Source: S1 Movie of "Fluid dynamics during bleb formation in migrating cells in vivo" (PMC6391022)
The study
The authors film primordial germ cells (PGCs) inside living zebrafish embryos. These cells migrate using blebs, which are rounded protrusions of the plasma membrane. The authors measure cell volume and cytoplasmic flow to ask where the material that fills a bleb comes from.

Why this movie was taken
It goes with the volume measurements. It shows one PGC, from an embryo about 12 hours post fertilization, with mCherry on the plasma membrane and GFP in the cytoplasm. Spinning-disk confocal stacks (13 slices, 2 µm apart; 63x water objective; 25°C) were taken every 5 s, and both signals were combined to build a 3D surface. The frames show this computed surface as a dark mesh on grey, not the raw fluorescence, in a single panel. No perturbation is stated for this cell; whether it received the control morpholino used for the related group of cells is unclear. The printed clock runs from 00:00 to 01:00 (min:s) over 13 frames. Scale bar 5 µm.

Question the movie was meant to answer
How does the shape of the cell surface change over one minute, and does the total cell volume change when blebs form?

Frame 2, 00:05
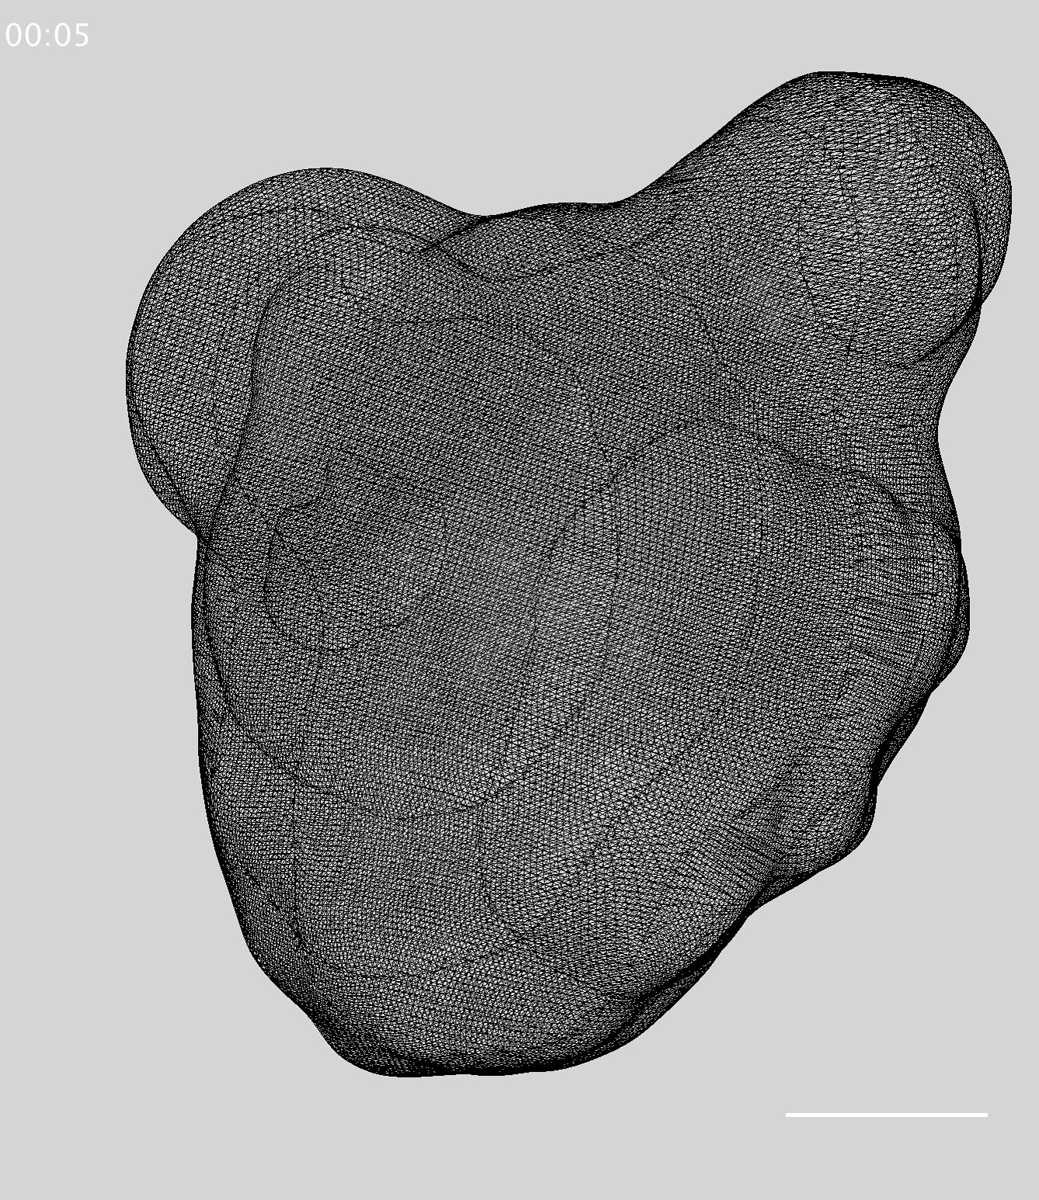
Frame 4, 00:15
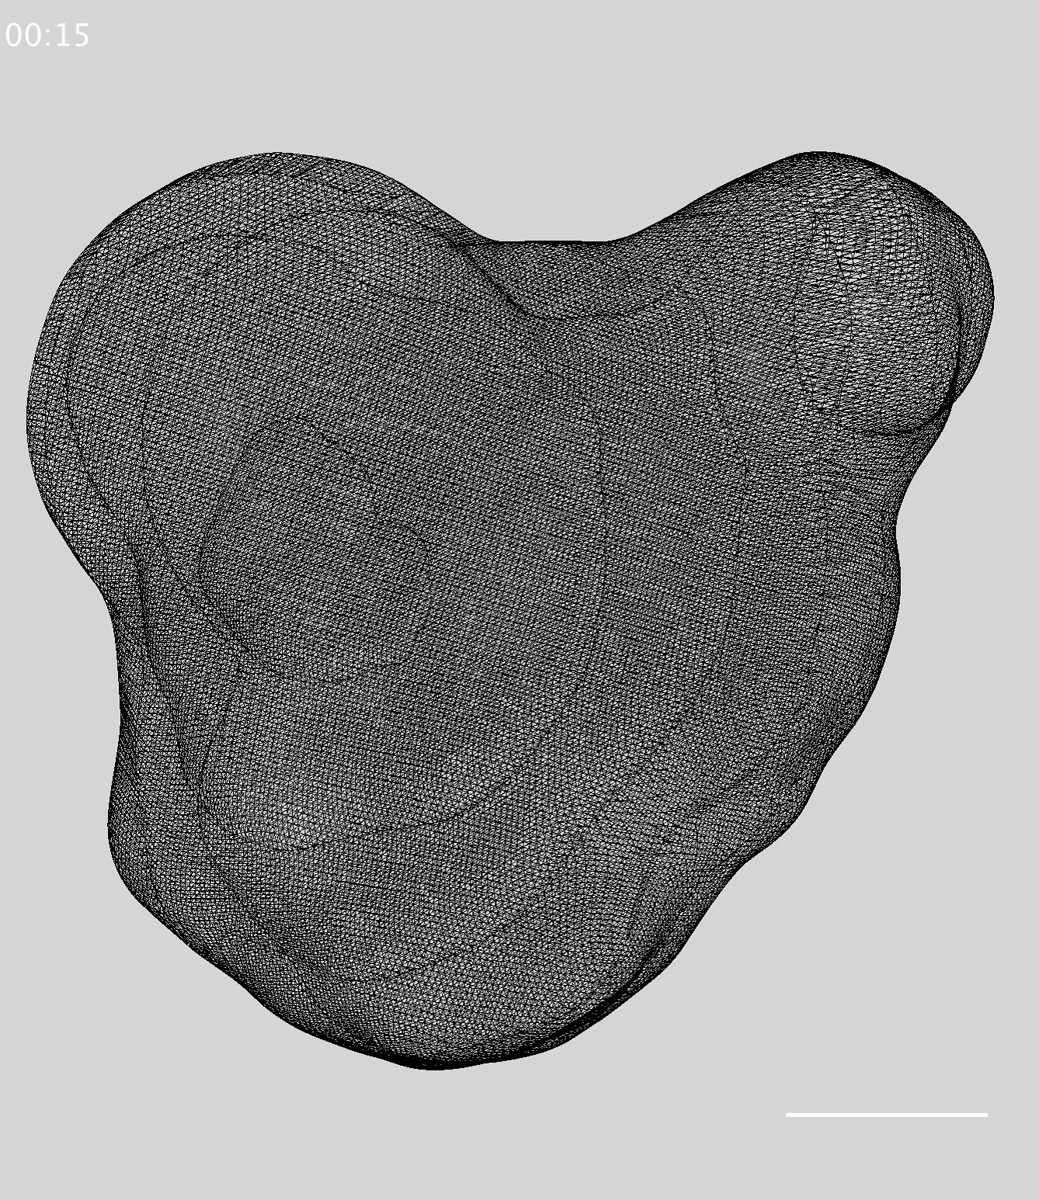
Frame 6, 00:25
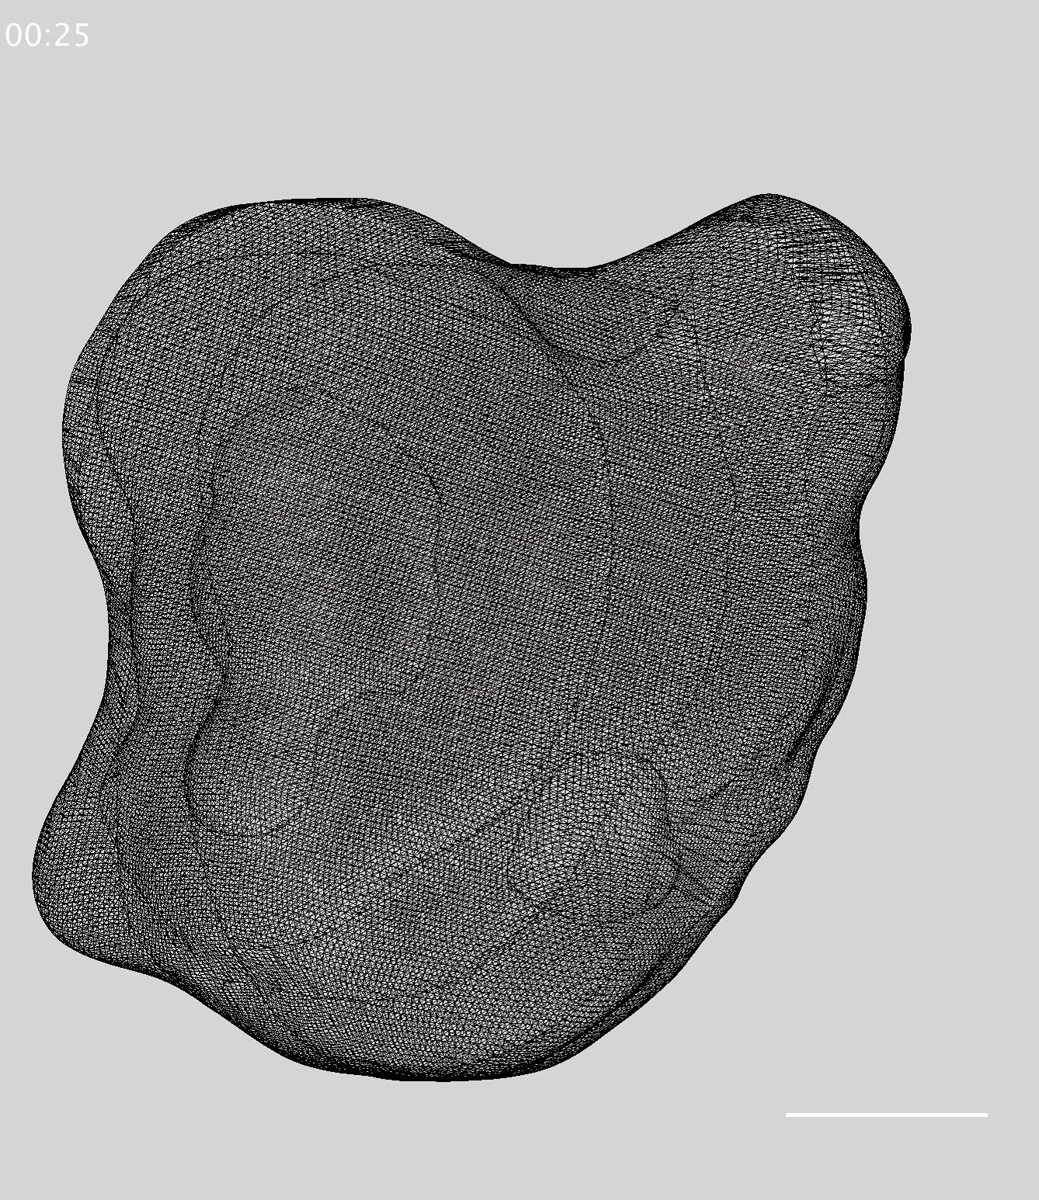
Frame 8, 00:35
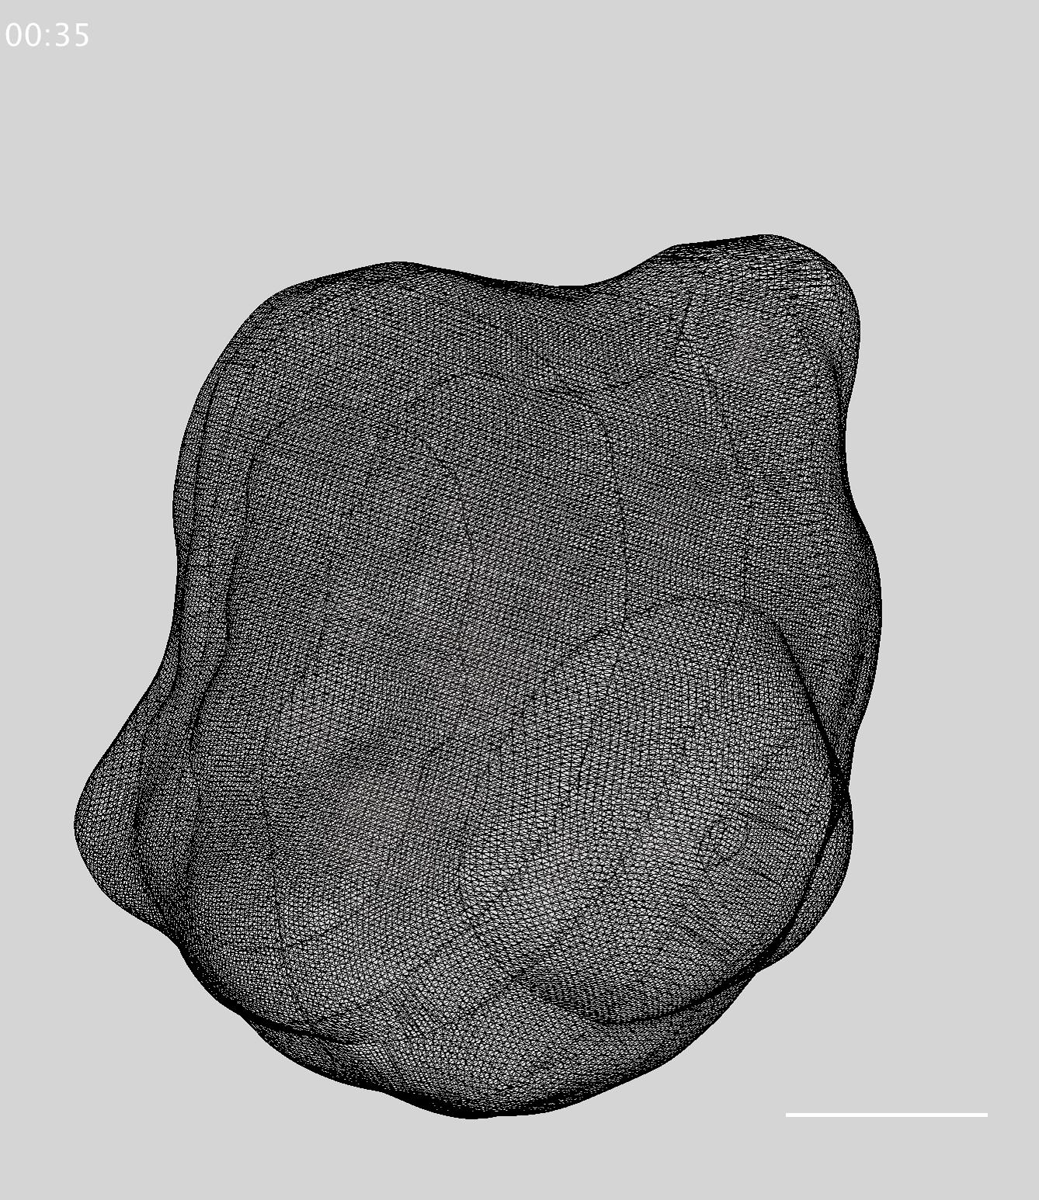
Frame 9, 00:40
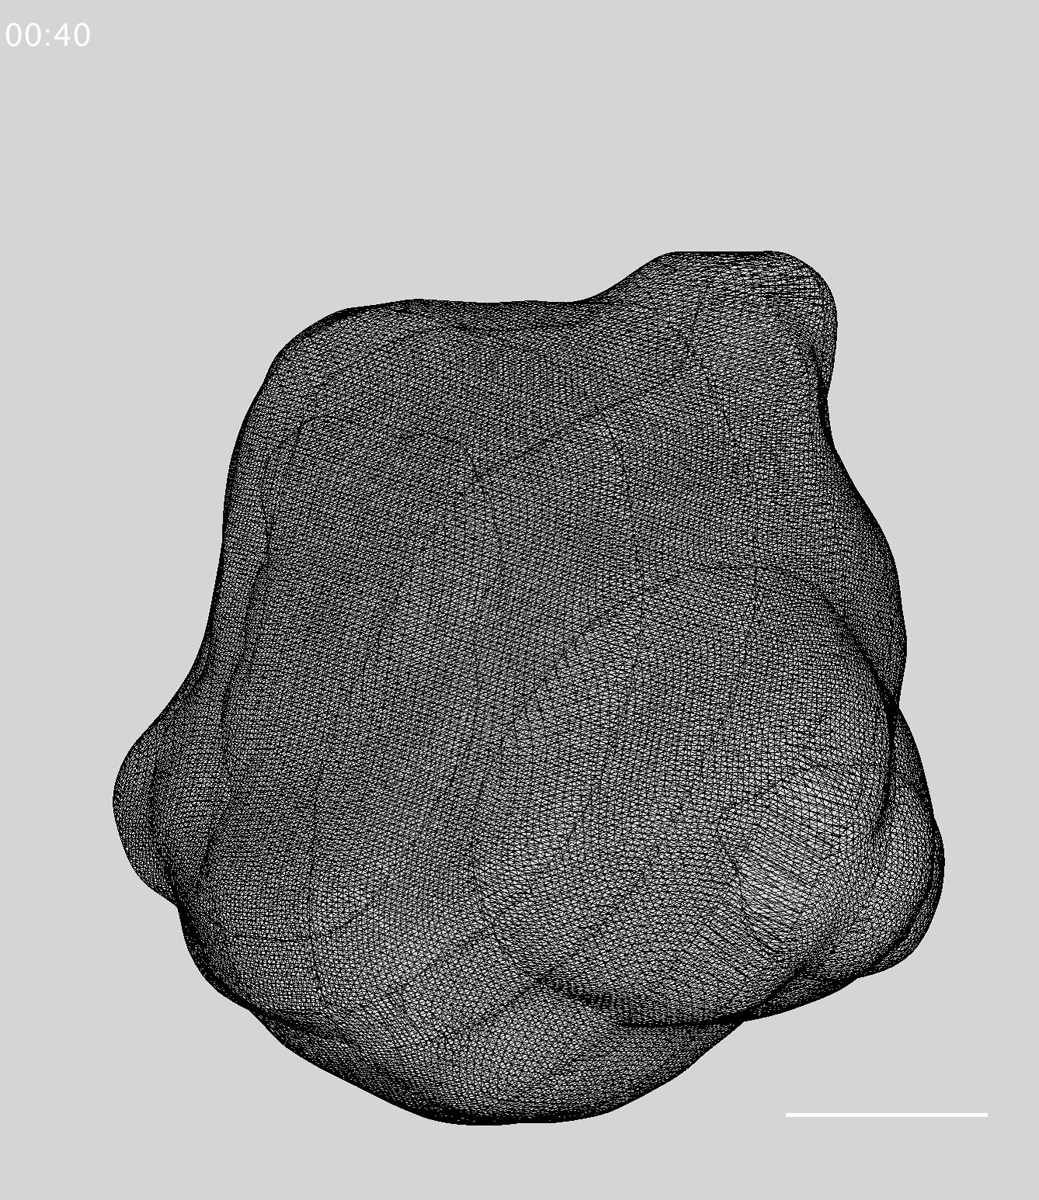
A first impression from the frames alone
Bleb sites may travel around the cell in one direction, like a stepwise circus movement. Seen in frames: major blebs appear at 00:05, about 00:15, 00:25, 00:35-00:40 and 00:45. In projection each starts farther round the perimeter in the same rotational sense, covering well over half a turn in about 40 s, and most start while the one before is slowing or retracting. Established knowledge: some blebbing cells show circus movements, in which a bleb propagates round the periphery because cortex re-forms behind it while membrane keeps detaching ahead. Inference: the cell may have a rotating weak zone followed by a zone of rebuilt, refractory cortex, rather than random 'tumbling'. The notes treat the events as competition or random switching and miss this order. Cautions: there are only five events, the third bleb faces the viewer so the path is not a simple ring, and the lower-end bulge at 00:55-01:00 breaks the sequence unless it starts another round.

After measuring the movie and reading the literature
One germ cell's blebs slide sideways, twice
In the first germ cell the bulges arise in one rotational order for about 50 seconds, which five events cannot separate from chance, but in one other cell of the four blebbing cells measured, bulges visibly slid along the edge, twice in the same direction.

Primordial germ cells push out blebs where membrane leaves the cortex. The first reader saw successive S1 blebs advance round the cell and proposed a stepwise circus movement. The tests that would settle it, long 3D tracks against shuffled sequences and imaging of the cortex, cannot be run on these movies. The chance tests that could be run do not support it for S1.

The order itself is there. The strongest outward movement passes through 140, 163, 208, about 300, 316, 329, 353 and 9 degrees over about 50 s, for three choices of centre, then goes back to 252 degrees. The cell does not turn: its old lobe stays at 43-55 degrees. An opaque rendering in S3 confirms the bleb facing the viewer, but it is the same cell.

Random sites give four same-sense steps 13% of the time, at least four of five 38%, and some axis fits 81%. Movement that thresholding joins into two stretches contains blebs the authors mark separately; at 5 s sampling, sliding and a new neighbouring bleb look alike. I give one circus sequence 0.15.

The better evidence is one other cell. Of four distinct blebbing cells measured, only S6 shows sustained sliding: 103 to 15 degrees and, starting about 38 s later, 131 to 19 degrees, both clockwise, near 1 um/s. The bleb's edge advances over surface that looks intact, leaving a bright line beneath it. That is seen; peeling from cortex is inferred from a membrane label. S6 is one focal plane, and overlaid arrows disturb the outline in places. Agreement in direction of two sweeps happens half the time by chance. S3 Cell-2 shifts once and then jumps; S4 shifts in opposite senses; neither exceeds permutation (p = 0.33, 0.85). One DN-ROK cell gives no event above threshold.

The source displays these cells without remarking on order: Fig 1 and S2 Fig for S1, and Fig 3 for S6, which stops at 16 s. Circus movements are already reported in isolated zebrafish prechordal plate cells, with asymmetric cortex assembly at the bleb neck (PMC2994655). What remains new is one germ cell in the embryo doing something alike; my literature search covered open papers by keyword.

Verdict: observation confirmed, interpretation partly supported. Circus-type sliding in the S6 cell is likely (0.75); a circus order in S1 is not, and a rotating weak zone is untested. Deciding test: minutes-long 3D imaging of membrane and F-actin in many tumbling germ cells, asking whether sliding direction persists from bleb to bleb.

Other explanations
For S1: 1. Chance order of separately sited blebs: P = 0.126, or 0.376 with the reversal; about 0.55. 2. New blebs favoured beside an earlier one, as in concave regions in Dictyostelium, with no handed wave: fits S1 gaps, S3 Cell-2 and the mixed senses of S4; curvature not measured; about 0.25. 3. Single circus sequence: 0.15. 4. Whole-cell rotation, or a rendering or stack-timing artefact: against, old lobe fixed and events present in a second rendering, which shares the raw data; about 0.05 together. For S6: a bleb crossing the focal plane, or arrow-driven outline error, about 0.25 together. A rotating weak zone followed by refractory cortex is untested: no actin, myosin or linker marker.

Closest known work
Nearest: PMC2994655 (opened by keyword). In isolated control zebrafish prechordal plate cells on non-adhesive substrates, some blebs propagated around the circumference by asymmetric cortex assembly at the bleb neck, called circus movements; ERM-deficient cells were less coordinated. Same behaviour and species. Left as new: one germ cell inside the embryo, two sweeps, without a cortex marker. PMC7588466 (keyword): PGC bleb angles and actomyosin at bleb sites; uniform Cxcl12a gives blebs all round. PMC5532237 (keyword): concave-site rule. PMC9337749, PMC8260996, PMC3989058, PMC3863412 (keyword): no circus movement in the passages returned. None was read in full.

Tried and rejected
S3 Cell-1 as an independent repeat: same cell as S1. Significance of S1 order: P = 0.126 fixed axis, 0.81 free axis; permutation p = 0.22 for S1, 0.23 for its second rendering. Joined S1 components as continuous travel: withdrawn, they contain separately marked blebs. Asymmetry index by itself: uninformative, as it is 0.50 in the DN-ROK cell without events (p = 0.74). Shared handedness: rejected, S1 and S3 Cell-2 counter-clockwise, S6 clockwise, S4 mixed; view orientation unknown. S6 signals near 311 deg: the outline joining the scale bar, not counted. Whole-cell rotation: not supported. Not run: arrow-free S6 outline, curvature at bleb sites, 3D site placement.

